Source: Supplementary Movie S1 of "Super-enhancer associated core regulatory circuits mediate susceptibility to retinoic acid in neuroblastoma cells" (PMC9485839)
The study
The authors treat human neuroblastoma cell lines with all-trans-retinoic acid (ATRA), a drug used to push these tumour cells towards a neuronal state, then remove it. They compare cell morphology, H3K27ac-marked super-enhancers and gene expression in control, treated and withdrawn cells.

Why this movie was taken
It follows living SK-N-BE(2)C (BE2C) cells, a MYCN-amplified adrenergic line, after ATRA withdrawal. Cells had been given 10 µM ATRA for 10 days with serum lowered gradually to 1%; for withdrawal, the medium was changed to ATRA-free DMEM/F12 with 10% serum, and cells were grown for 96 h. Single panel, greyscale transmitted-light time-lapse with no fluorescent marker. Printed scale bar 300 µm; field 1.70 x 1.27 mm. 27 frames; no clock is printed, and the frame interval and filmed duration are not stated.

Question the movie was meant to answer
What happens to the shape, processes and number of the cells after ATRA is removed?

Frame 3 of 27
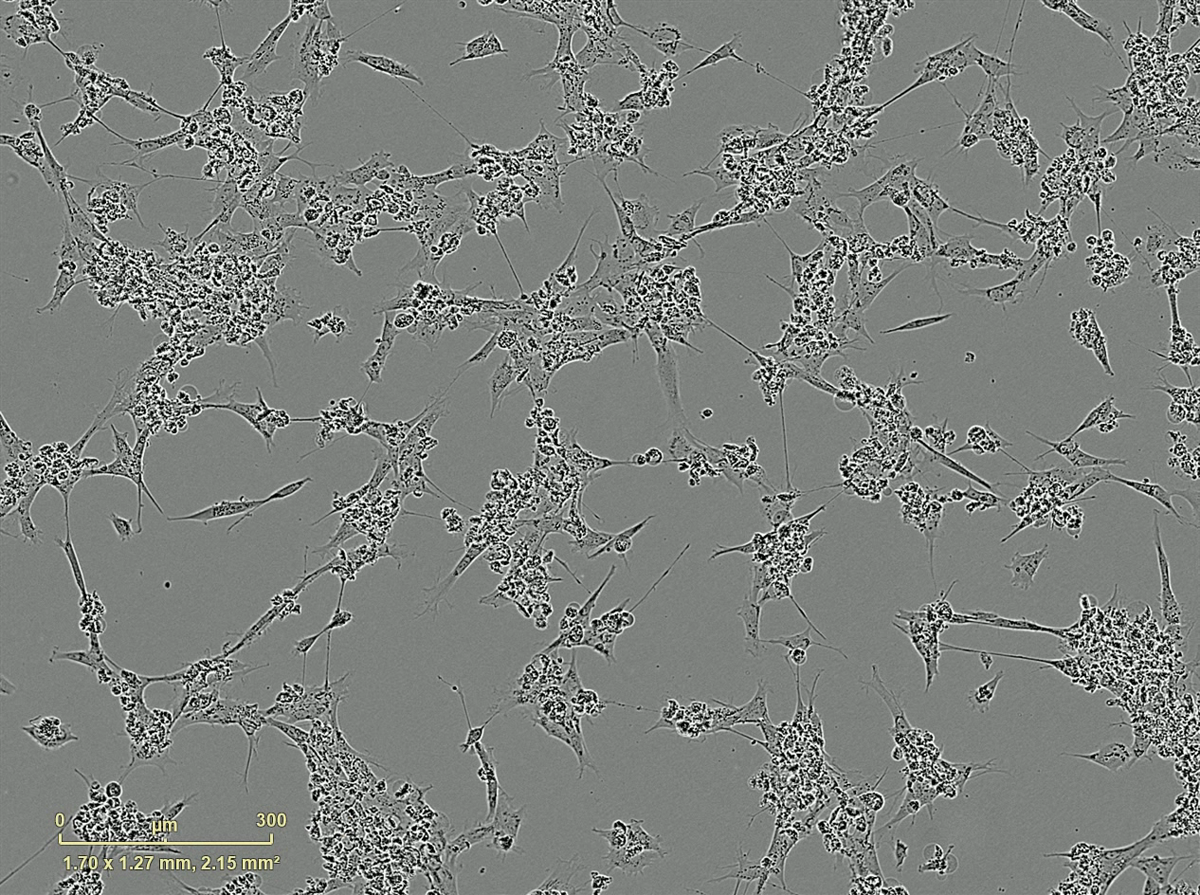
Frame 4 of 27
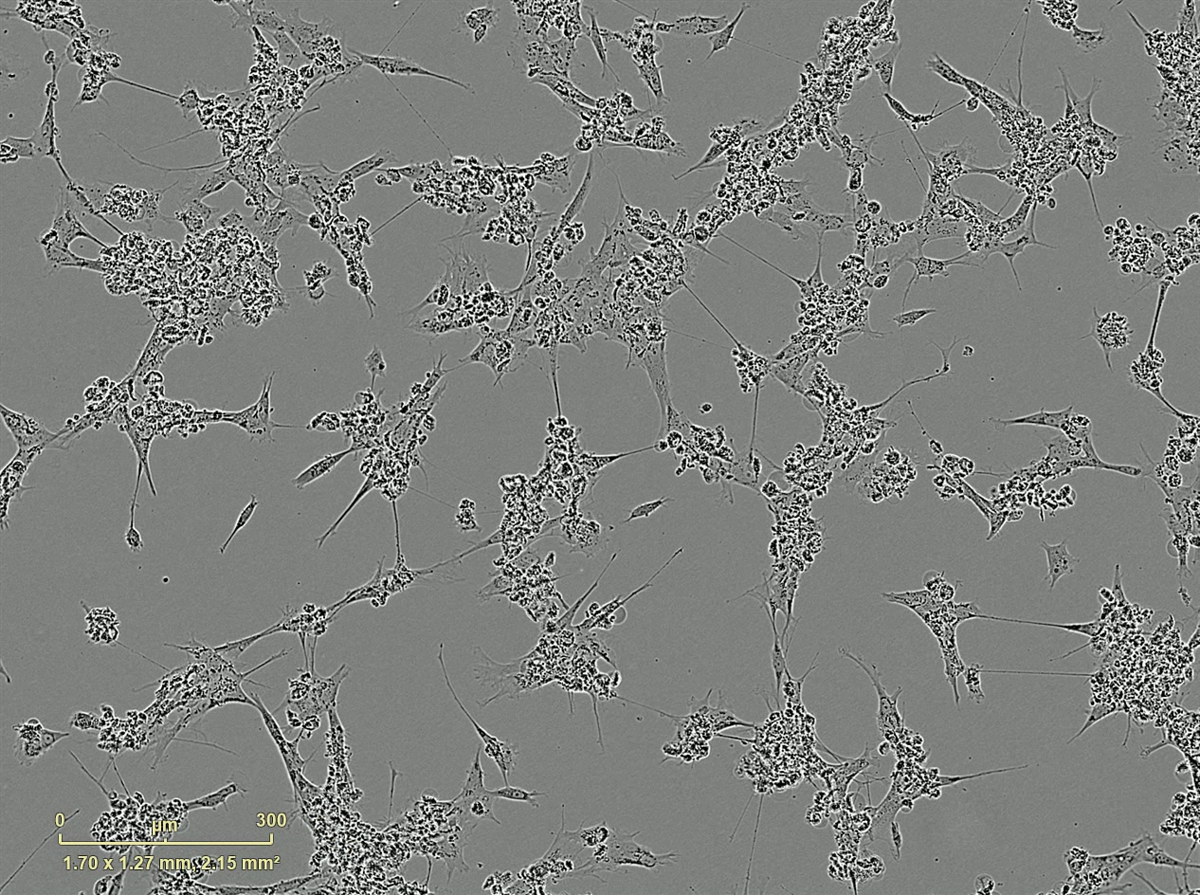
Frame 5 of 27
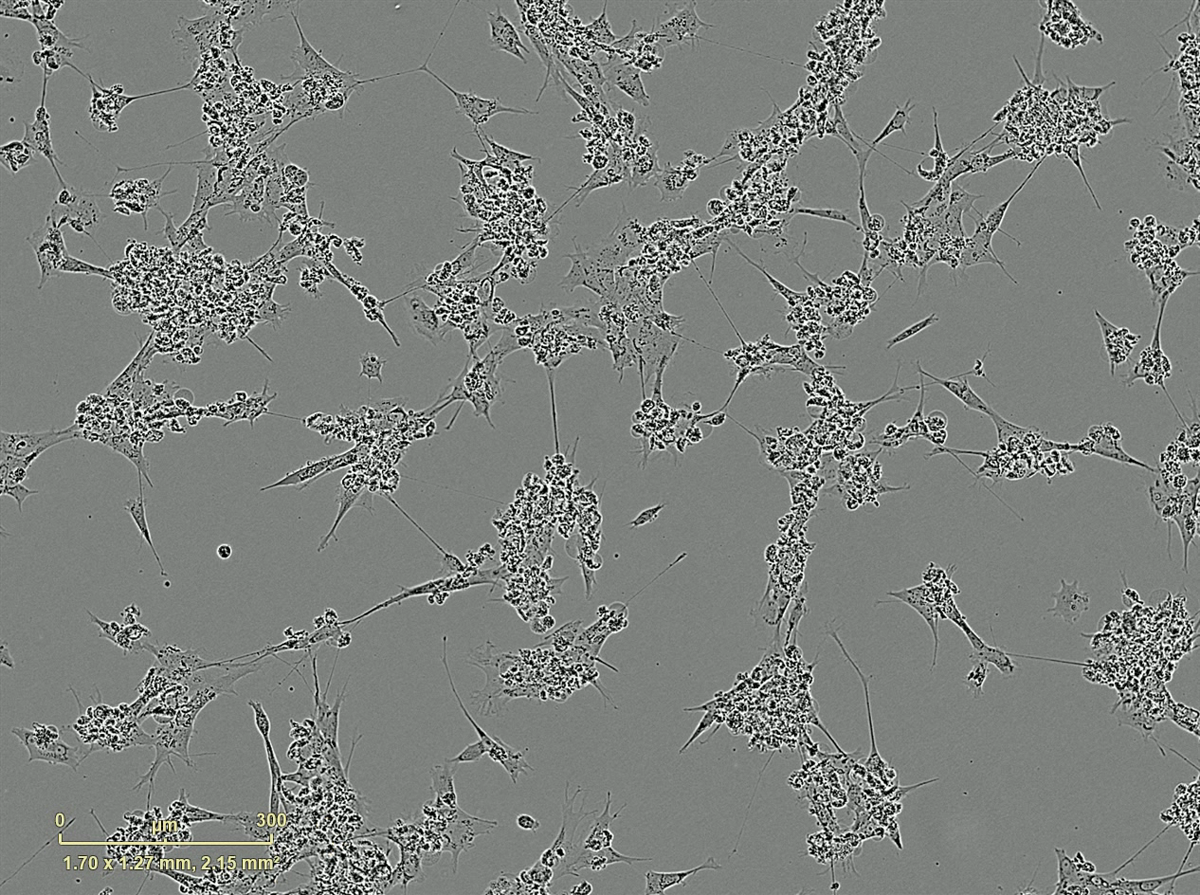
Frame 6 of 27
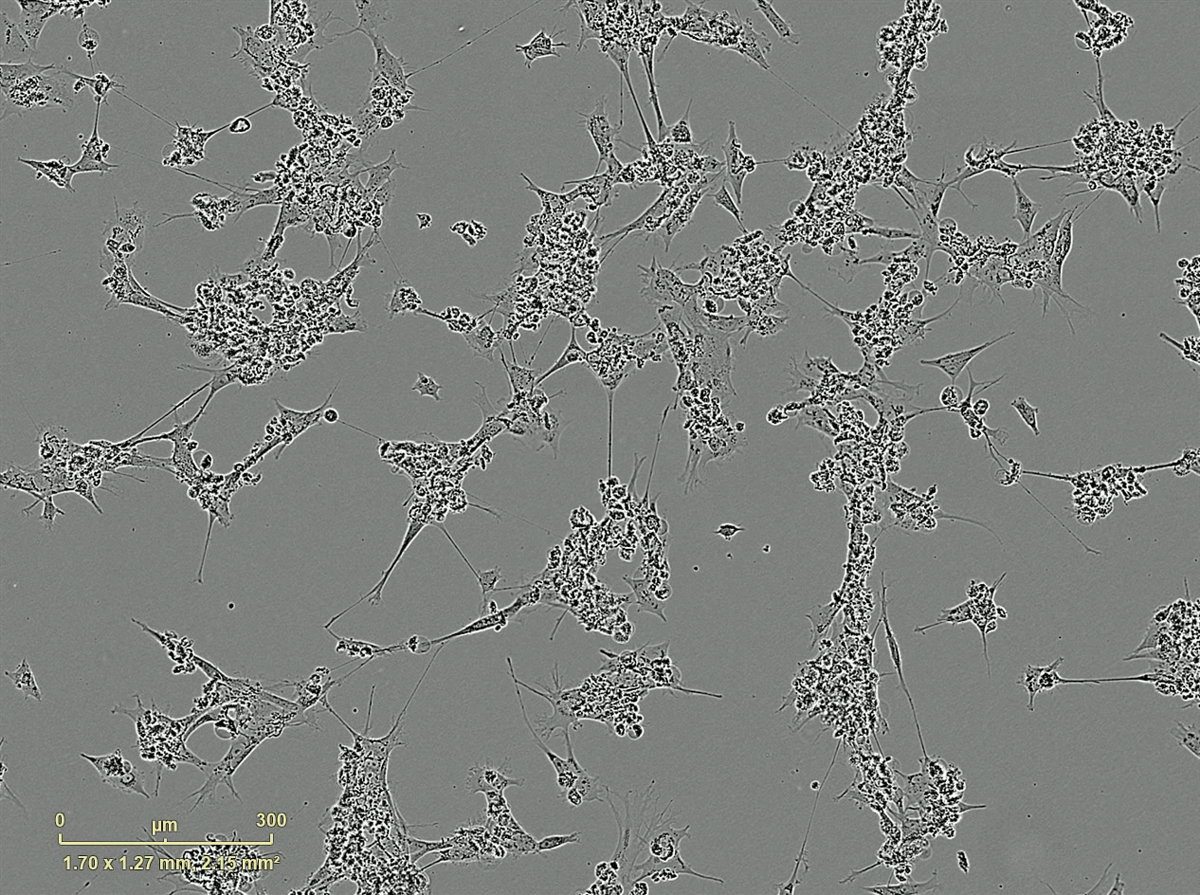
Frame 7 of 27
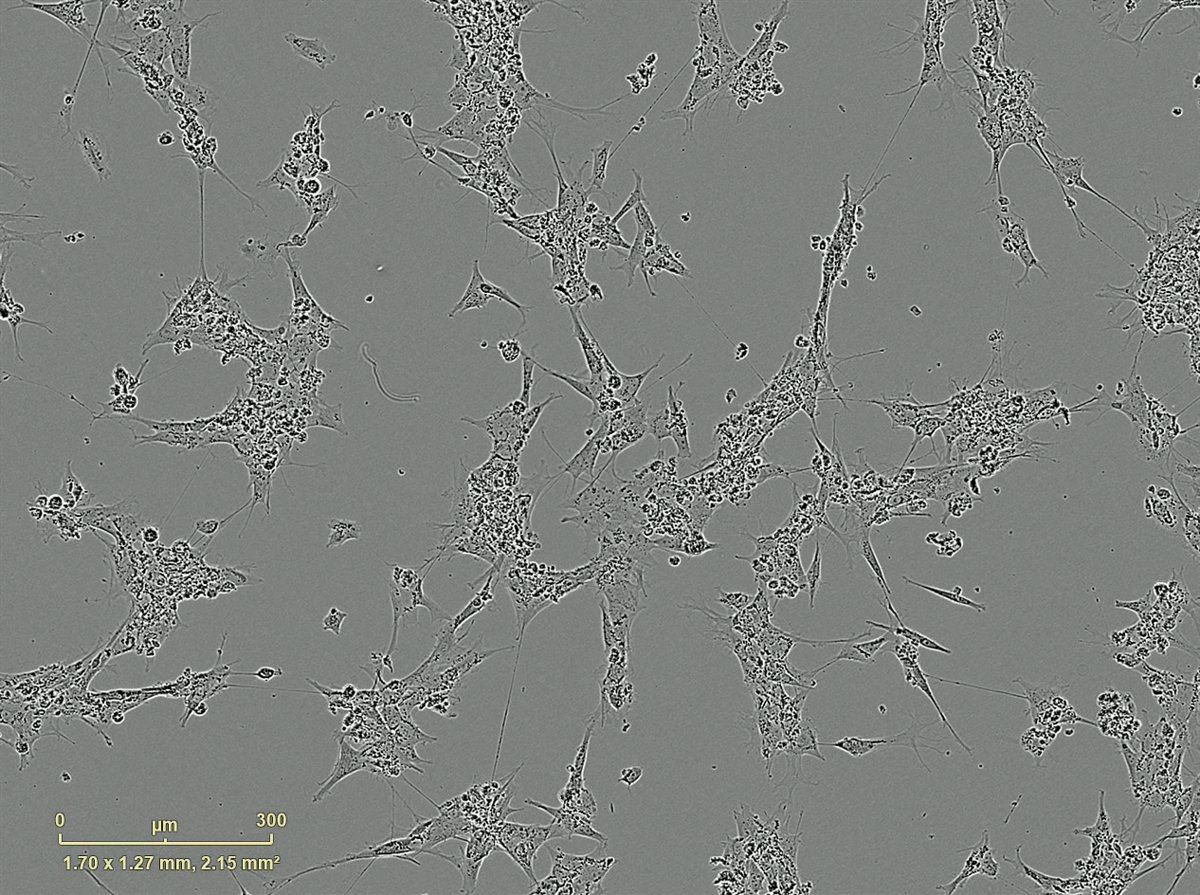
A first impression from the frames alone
Switch from contracting clumps to a spreading culture, delayed and abrupt rather than gradual. Seen: in frames 1-5 the clumps tighten and cover falls (notes: about 57% to 46%). Between frames 6 and 7 the clumps become low and star-shaped and lose many small refractile bodies, and cover then rises to about 66% by frame 11. Inference: serum-fed cells would be expected to start spreading early, so an initial compaction followed by a step needs an explanation. Possibilities are a threshold in adhesion versus contractility, washing away of loose cells, or frames 1-6 still being in ATRA/low serum with the real medium change near frame 7. The last would redefine time zero for the whole movie. Field jumps at frames 6 and 7 coincide, so handling is a serious confounder.

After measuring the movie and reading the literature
Cell clumps tighten, then flatten after plate repositioning
In one film, tumour-cell clumps draw together and then, just as the imaged field jumps, the same clumps flatten and spread; this could be a response to an unrecorded medium change, but the film carries no clock that would prove it.

What would settle the cause is missing: there is no clock, no medium log and no sham-wash or ATRA-kept culture. The trigger below is therefore an inference from one culture; the change of shape is what is seen.

Early on the cells draw together into tall, bright clumps joined by thin cables. Within registered areas cover falls in four of four frame pairs up to frame 5, then stops. At frame 6 brightness rises in all twelve tiles, and at frame 7 it falls in all twelve. Cover then climbs from 41% to 62% by frame 11.

These are the same cells. The field moves about 350 µm between frames 6 and 7, yet the overlap registers clearly. Of 34 clumps in the shared area 30 were found again, and 27 of those 30 were dimmer. That test leans towards dimming, since it starts from bright spots: without a jump, 24 of 41 dimmed, though only slightly. A change in fine image detail at the same moment means some of the loss may be optical. The later spreading cannot be, as it continues through frames without a large jump.

The change is less abrupt than described. Brightness roughly halves per frame after the onset, and a decay fitted to later frames predicts frame 6 within 4% on bright-pixel measures. Dark-pixel measures miss by about 9%, and cover does not follow the curve at all. A sharp onset followed by relaxation fits; a threshold is not needed.

The onset lies on two successive jumps. In Movie 2 cover also drops across a jump, in twelve of twelve tiles, and recovers without another one, although its clumps taken singly do not brighten consistently (14 dimmer, 16 brighter). The films agree if the medium was changed between frames 5 and 6, and disagree if it was between 6 and 7. Three later jumps did not flatten the culture, but clump counts there are mixed and the cells were already spread.

The paper shows end points only (Fig 1B, S1A) and daily counts that fall until withdrawal and then rise (S1B). Both suit an unrecorded change near frame 6, which I put at 55%, and at 35% for its being the withdrawal itself. Against it, the caption says 'after withdrawal', cover was already falling before any jump, and a daily handling cycle would let the whole film span 96 hours. Serum contraction that relaxes unaided stays at 25%. The nearest opened paper already ties steps in an impedance trace to medium replacement (PMC10233976). This film should not be used to time the response to ATRA removal.

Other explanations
1. Withdrawal before frame 1, with a serum-induced contraction that relaxes unaided: about 25%. For: Movie 2 spreads over frames 4-8 with no jump, and the 96 h arithmetic above. Against: decline lasts four to five frames here against one interval in Movie 2, and relaxation begins at a jump. The serum/Rho mechanism is established knowledge, not tested here.

2. Handling alone flattens cells: about 10%. Against: of 3 later large jumps, shared-area brightness rose slightly in all 3 (12-tile counts up 10, 8 and 9), but clump by clump the result is mixed (brighter 19 of 29, 20 of 44, 17 of 26). A weak test, since cells were already spread and medium may also have been changed.

3. Intrinsic switch with no external trigger: about 5%. Not excluded, but coincidence with jumps is then chance.

4. Loose cells washed away: under 5% as main cause. 30 of 34 clumps are re-found; a minor loss may explain the cover dip at frame 7, and 4 clumps were not re-found.

5. Different field or refocus: under 5% as main cause. Overlap is clear, but the step in fine-detail ratio at 6|7 (1.55 to 2.02) means part of the brightness loss may be optical. Cover rising over frames 7-11 with no large jump cannot be.

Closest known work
Nearest opened besides the source: PMC10233976, SH-SY5Y under retinoic acid followed by impedance; it attributes sudden shifts of the trace to full medium replacement on days 3 and 6. Same: medium change makes a step in a coverage-like readout. Differs: RA kept on, other line, no clump images, and its steps are not shown to be shape changes. PMC9485839 (source, opened): same end states, no time course. PMC12553970 (passages opened): Incucyte of neuroblastoma every 6 h for 5 days; no withdrawal passage returned. PMC11201523 (passages opened): LPA as a mitogen in serum-starved neuroblastoma; no contraction in returned passages. PMC3639069 (opened): BE(2)-M17 with RA; no match for clump, aggregate or withdraw. PMC6282191 (not opened): low serum plus RA in Neuro-2a. Serum/LPA neurite retraction is recalled knowledge; checks did not return the original papers. What is left as new: only a frame-by-frame description of contraction then flattening in one BE2C culture.

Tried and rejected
Different field at frame 7: rejected. Wash-away as main cause: rejected, 30 of 34 clumps re-found. Focus as sole cause: unlikely, partial share not excluded. A discontinuity in refractility: not required by bright-pixel fits, slightly favoured by dark-pixel fits. Handling as a general flattening stimulus: not supported by 3 later jumps, weakly. Clump-level contraction at Movie 2's jump: not confirmed, 14 against 16. Continuous tightening through frame 6: not confirmed, cover stops falling at frame 5. Absolute timing: not recoverable.

